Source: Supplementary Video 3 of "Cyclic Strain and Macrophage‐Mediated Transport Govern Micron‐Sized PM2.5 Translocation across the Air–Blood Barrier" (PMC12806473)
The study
The authors build a lung air-blood barrier on a chip from epithelial cells, endothelial cells and macrophages, stretch it cyclically, and study how plastic particles, used as stand-ins for fine air pollution, interact with it. They also examine what happens to particles that macrophages have taken up.

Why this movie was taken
It belongs to the second part, in a glass-bottom dish without the barrier or stretching. Macrophage-like cells (human THP-1 cells differentiated with PMA) were given 2 µm polystyrene particles for 4 h, then the calcium ionophore A23187 (5 µM). Blue: particles. Red: lysosomes (LysoTracker). Green: plasma membrane dye (CytoTrace). Brightfield is overlaid; blue and red overlap looks magenta. Single panel, live confocal; yellow boxes are the authors' marks. The printed clock runs 00:00 to 08:13, apparently min:s, over 51 frames (about 10 s apart). Whether 00:00 is the moment of drug addition is not stated. Scale bar 50 µm.

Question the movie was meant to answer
Under A23187, does the position of the particles relative to cells and lysosomes change, and do the cells themselves change?

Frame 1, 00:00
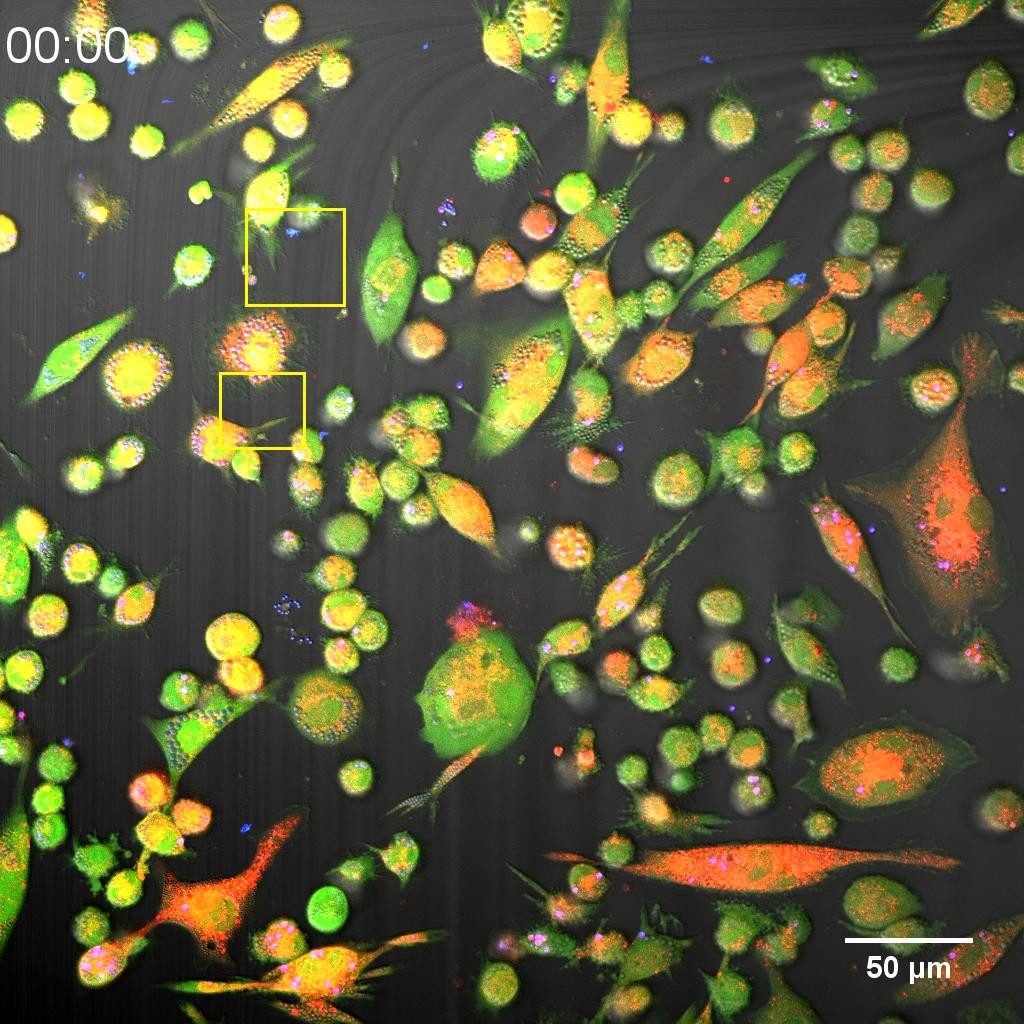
These THP-1 cells, driven by PMA into a macrophage-like state, have had 4 h to engulf polystyrene beads they cannot digest. Macrophages normally wrap such a particle in plasma membrane, and the resulting phagosome matures by fusing with acidic lysosomes, which LysoTracker reports. A23187 carries calcium across membranes. In other cells, a calcium rise makes lysosomes dock and fuse with the plasma membrane, which could empty a bead-laden compartment outward; sustained calcium can also contract the cortex, injure the membrane or kill the cell. The experiment asks which of these happens.

At this point uptake is well under way but uneven. Many cells hold several beads within LysoTracker-rich cytoplasm, consistent with delivery to phagolysosomes, although overlap alone cannot prove that a bead lies inside one. The cells range from round to spindle-shaped to broadly spread, suggesting uneven differentiation and adhesion. In the largest spread cells, lysosomes crowd around a LysoTracker-poor nucleus, and their retained acidity suggests working proton pumps. Fine membrane projections fringe many cells. Single and clustered beads already lie between cells, so a free bead later is not by itself evidence of expulsion; it must be traced from a cell. This may not be a drug-free baseline.

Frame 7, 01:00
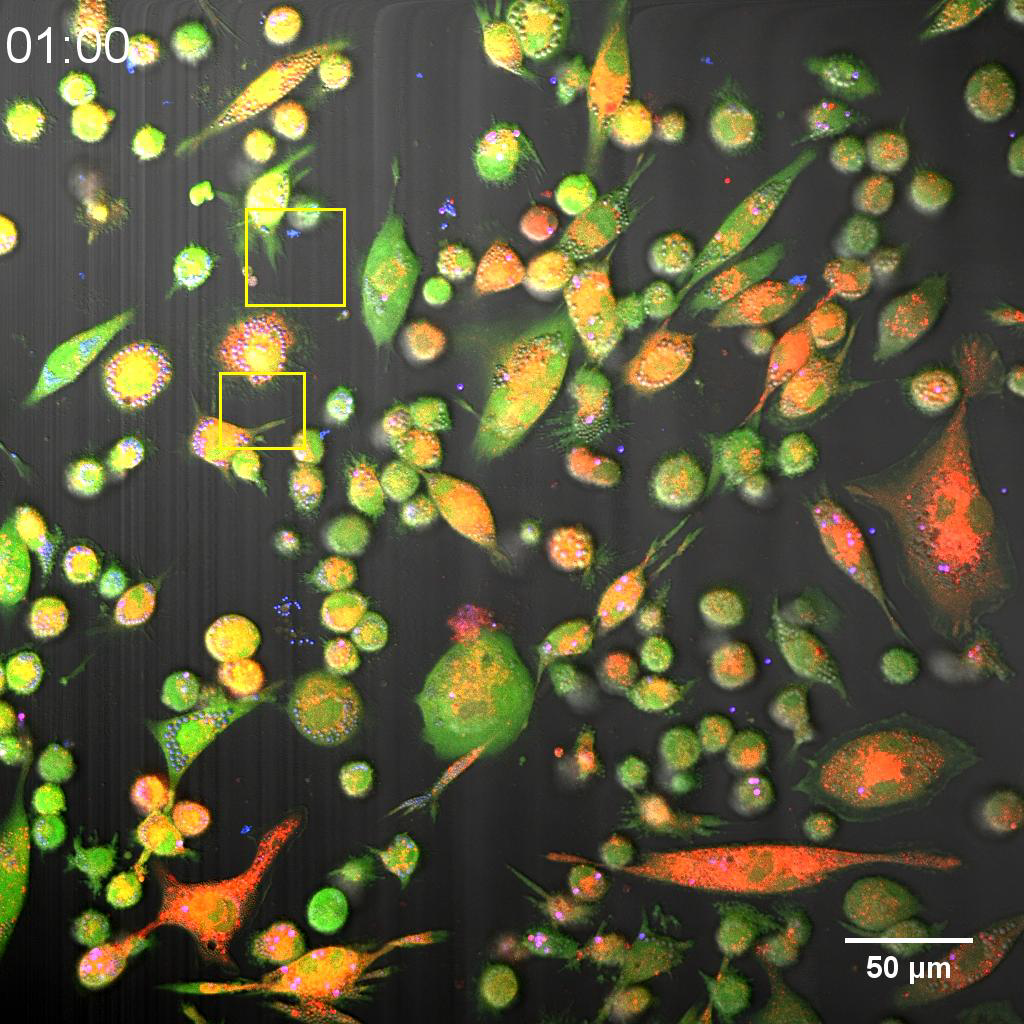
The macrophages have not visibly responded over this first minute. Spread and spindle cells keep their outlines, round cells neither swell nor bleb, and fine membrane projections remain extended, so there is no sign yet of cortical contraction or gross membrane failure. Beads stay with the cells that held them, including the pair in a small round cell and those in the long spindle cell. I cannot trace any bead from a cell into the medium. LysoTracker still marks the lysosome-rich cytoplasm, arguing against widespread loss of acidity.

In other cells, ionophore raises calcium within seconds to minutes. Either the drug has not yet reached an effective level here, or pumps and mitochondria are still buffering calcium, or the response has begun below what this view resolves. Single small lysosomes fusing with the membrane, for instance, would probably go unnoticed. No calcium reporter is present to decide between these.

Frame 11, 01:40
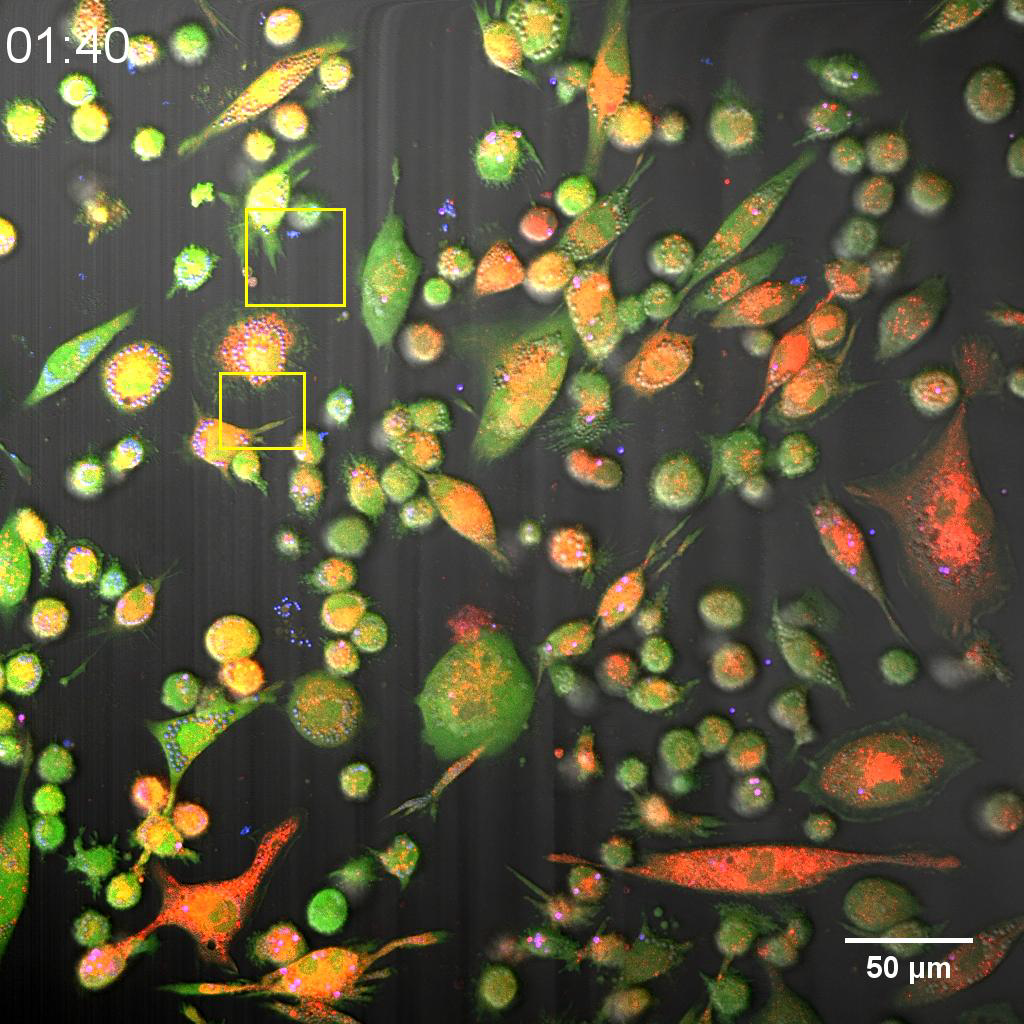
The first clear change at a cell surface appears here, in one macrophage and in its detached-looking membrane. Near the lower edge of the field, a thin, lobed membrane extension lies beside a spiky, spread cell. Between about 01:20 and 01:40 it draws up into three separate round bodies, each only a few micrometres wide. A membrane sheet that loses its actin support tends to pull into spheres, so this looks like fragmentation or vesiculation of a protrusion. In lymphoma cells, a calcium ionophore disrupts actin and makes the plasma membrane shed particles within minutes (PMC3918691), which makes the same process plausible here. The neighbouring cell itself still has its spikes.

A small membrane-dye-positive fragment above the upper box also turns from smooth-lobed to knobbly. Around the bead-laden cell between the boxes, ruffles are no more than slightly clearer, which a small focus shift could explain.

Most other cells keep their shape and projections, and LysoTracker dims only gently and everywhere, as bleaching or focus would do. Beads I can follow remain with their cells, and those already outside have barely moved, so there is still no evidence of expulsion.

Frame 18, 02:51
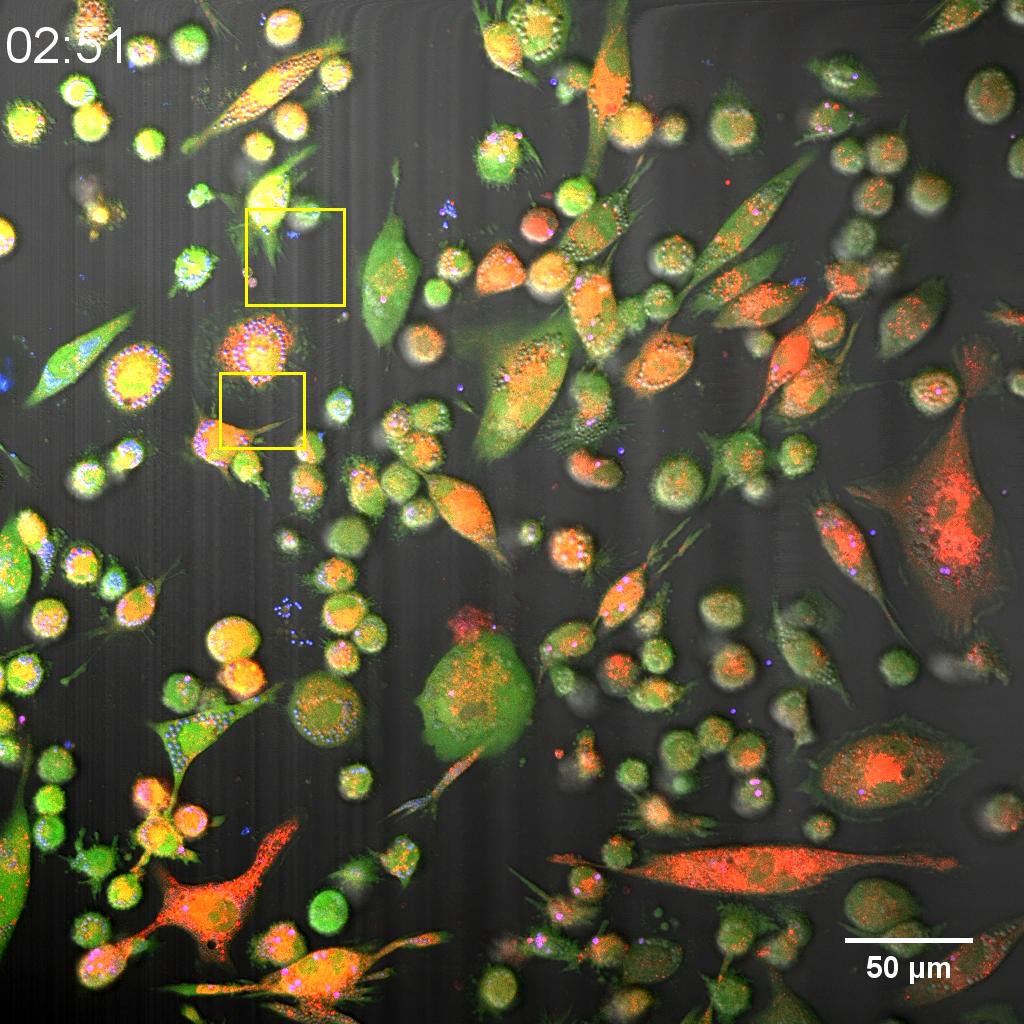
One macrophage now changes as a whole cell. The spiky cell near the lower edge, next to the round bodies, pulls in or loses its spikes between 01:40 and 02:51 and becomes a smooth, dim oval. Its LysoTracker signal falls by roughly a quarter, well beyond the slight dimming of the field, and the three round bodies beside it persist. Loss of spikes, rounding and a spreading pallor together suggest that cortex and adhesions have given way and that lysosomes are losing acidity or the cell is losing dye. Calcium overload could do this, but nothing here reports calcium or membrane integrity. A bead at its edge stays attached, so this cell deteriorates without letting go of its visible particle.

The membrane-dye-positive fragment above the upper box rounds into two small bodies, a similar vesicle-forming change. Nearly all other cells keep their outlines and spikes, and the large spread cells neither contract nor lose their LysoTracker-rich centres, so the response is confined to single cells.

Beads I can follow stay in their cells. A bead cluster enters at the left margin from about 02:00 and cannot be traced to a cell. It probably drifted into view, so it is not evidence of expulsion.

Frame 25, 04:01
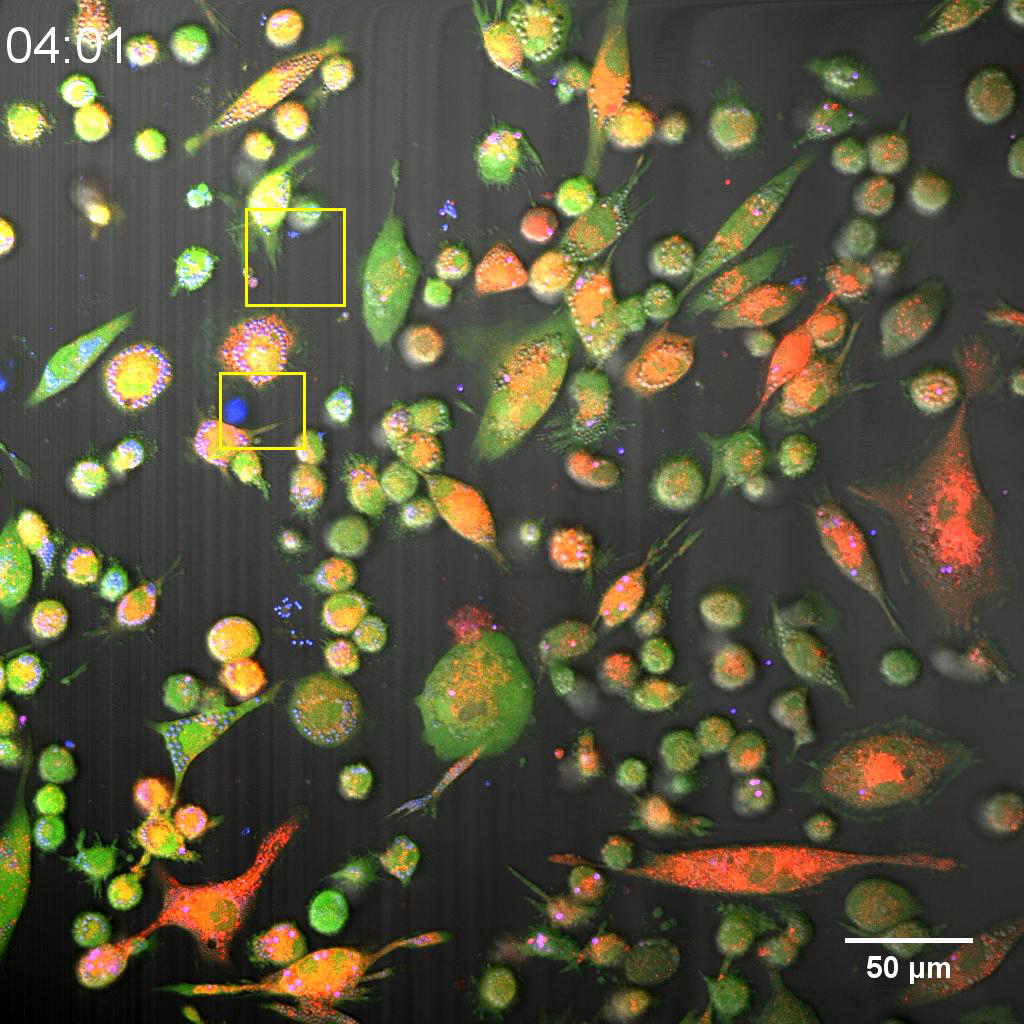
The first abrupt change in particle position comes from 03:31. A dense, particle-positive body appears in the gap between the two bead-laden macrophages at the lower box, almost touching the lower cell. It brightens over the next 30 s while its apparent width grows from about 8 to 11 µm, and its centre shifts about 2 µm away from that cell. No LysoTracker signal is detectable over it, so it is not visibly inside an acidic compartment.

Fusion of a bead-filled phagolysosome with the plasma membrane could deposit such a cargo and dissipate its acidity. But I see no bead cluster moving to the cell edge, no opening, and no loss of beads from the lower cell. Ionophore-triggered lysosome fusion in fibroblasts mostly releases contents only partly, through pores under 30 nm (PMC439782), so a body several beads wide would need a much larger exit. Fading in while broadening is what an aggregate sinking into the focal plane would do, which makes settling from the medium the simpler guess.

Meanwhile a second macrophage deteriorates: the oval cell beside the largest spread cell broadens and loses about a quarter of its LysoTracker signal, with its two beads still in place. Most cells keep their shape and signal, so general lysis is unlikely.

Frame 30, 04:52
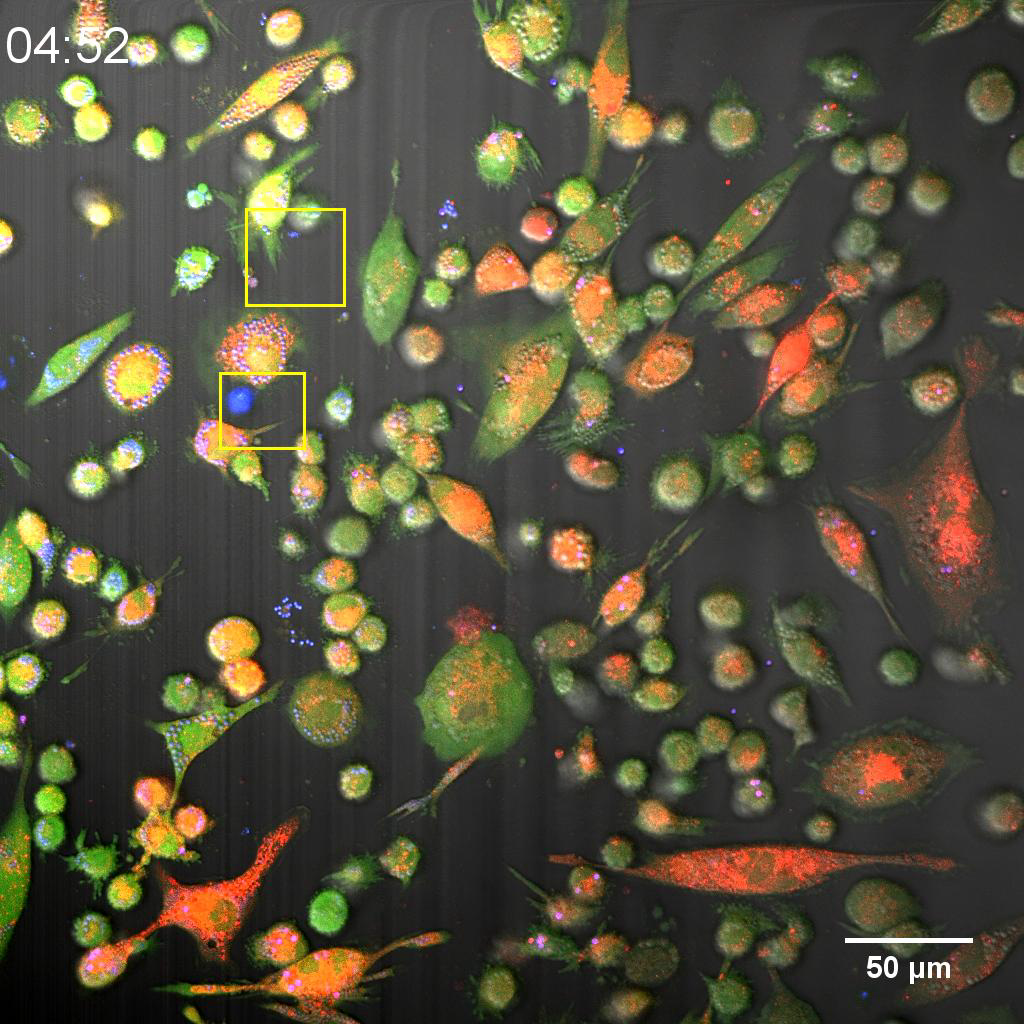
The dense particle body at the lower box behaves as a loose, mobile object. It slides a further 4–5 µm away from the lower macrophage and toward the bead-laden one above, while its apparent width settles at about 12 µm. The movement is gradual, and neither neighbour visibly extends a process to pull it. The body still lacks detectable LysoTracker, and both cells keep their beads. Drift or settling of an extracellular clump is probably the simplest explanation. A recently expelled aggregate could also drift, so the motion does not settle its origin. Loose particle clumps also linger at the left margin, beside no obvious source cell.

Two more macrophages begin to change. From about 04:41 a smooth, thin, membrane-dye-positive skirt spreads around the upper bead-laden cell. It differs from the ruffles seen there earlier, and is probably a shallow bleb or a sheet of membrane lifted off the cortex. In a round, bead-laden cell near the upper left, the bright diffuse signal starts to fade from about 04:31 and the beads stand out as a ring just inside its edge, consistent with early leakage or loss of acidity. Its beads stay inside. Most other cells hold their outlines, spikes and LysoTracker-marked lysosomes, so the response remains scattered.

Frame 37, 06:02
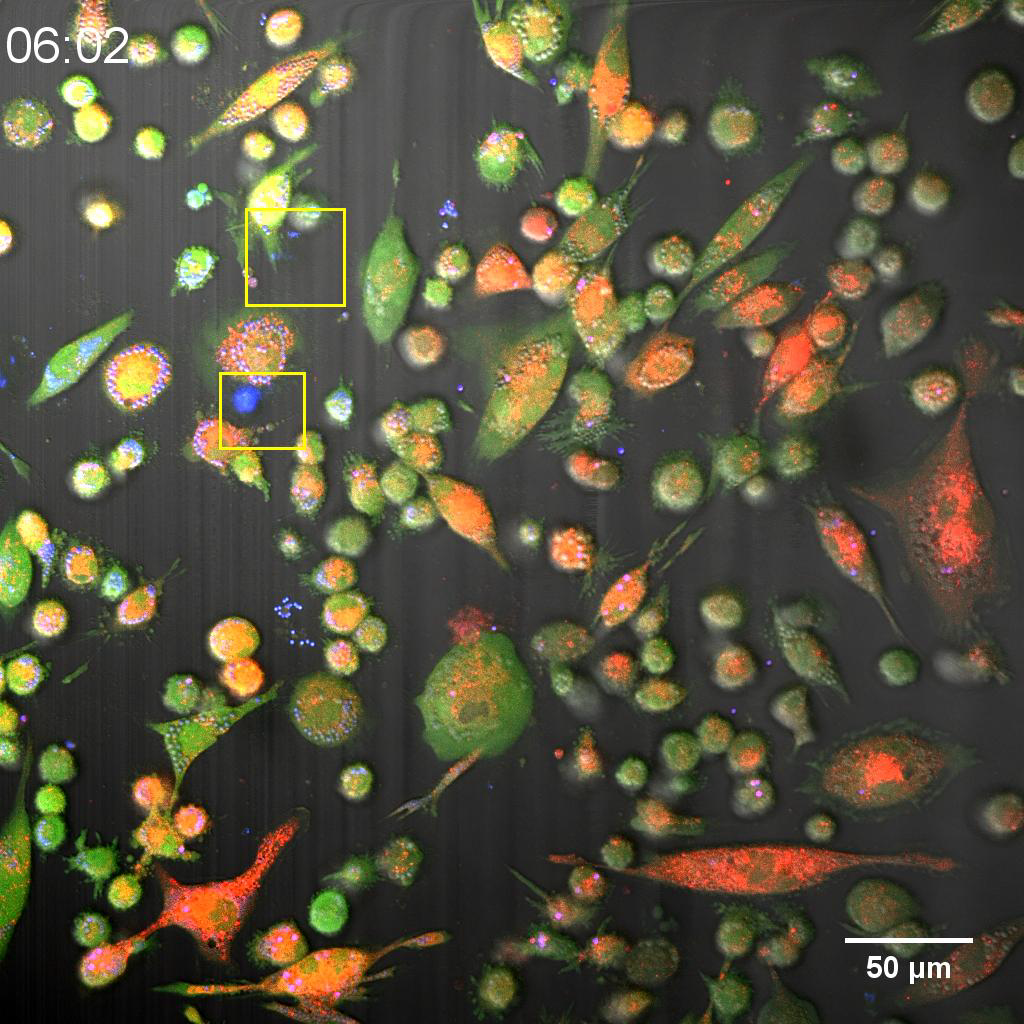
Both bead-laden macrophages flanking the lower box now deteriorate. In the upper one, the diffuse LysoTracker and membrane-dye signal fades progressively from about 05:20, exposing discrete lysosomal puncta and beads that stay put, while its membrane skirt brightens. In the lower one, a slender process is continuous at 05:22 and by 05:42 has become a row of dots; spikes on its other side also break up. A small pale bulge then emerges from its outer edge at about 05:42–05:52. Calcium ionophore disrupts actin in other cells (PMC3918691). A membrane tube without that support tends to pearl, and membrane freed from the cortex bulges outward under pressure, so loss of cortical support probably links these changes. The round cell near the upper left also keeps fading, with its bead ring intact.

The dense particle body creeps only about another 2.5 µm and still carries no detectable LysoTracker. At 05:32 a faint particle signal appears over the pointed process of the bright macrophage at the upper box. By 06:02 it has moved to near the tip, as a blurred trace distinct from the small aggregate that has sat beside this cell throughout. It could be detaching from the cell surface or sinking past it; no exit is visible.

Many spread cells keep their outlines and signal.

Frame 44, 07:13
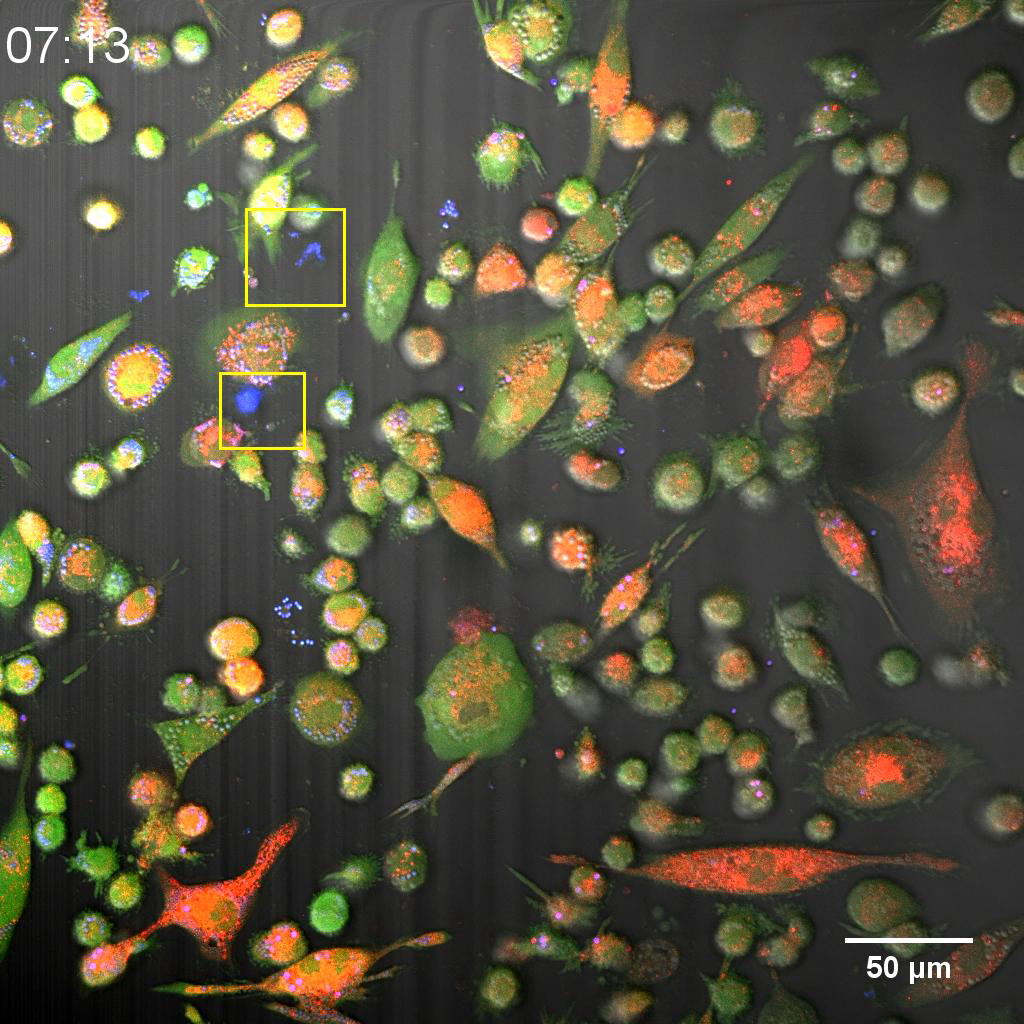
The failure of single macrophages becomes plain. At the lower box, the lower bead-laden cell's diffuse LysoTracker and membrane-dye signal, already falling since about 05:32, levels off near 06:42. Its pale bulge swells into a broad, smooth bleb, and its beads stay with the cell. Between 06:12 and 06:42 a round cell with a ring of beads, in the group below the boxes, gains a similar pale rim, and a knot of adjoining cells toward the lower left starts to lose signal and outline. Calcium overload can weaken the cortex and injure plasma and lysosomal membranes, so swelling with lost acidity is a reasonable guess, though no viability dye confirms death. Most spread cells remain intact.

In the upper box, the faint trace leaves the tip of the cell's process and becomes a branched bead cluster about 14 µm long. Its centre moves some 14 µm from 06:02, but only about 7 µm from 06:22, because much of the earlier shift comes from more of it brightening into view. It carries no detectable LysoTracker. Release could look like this, but I see no exit, and an object settling into focus would brighten the same way. A second cluster drifts in near the left spindle cell's tip from 06:32, also untraced, which supports drift.

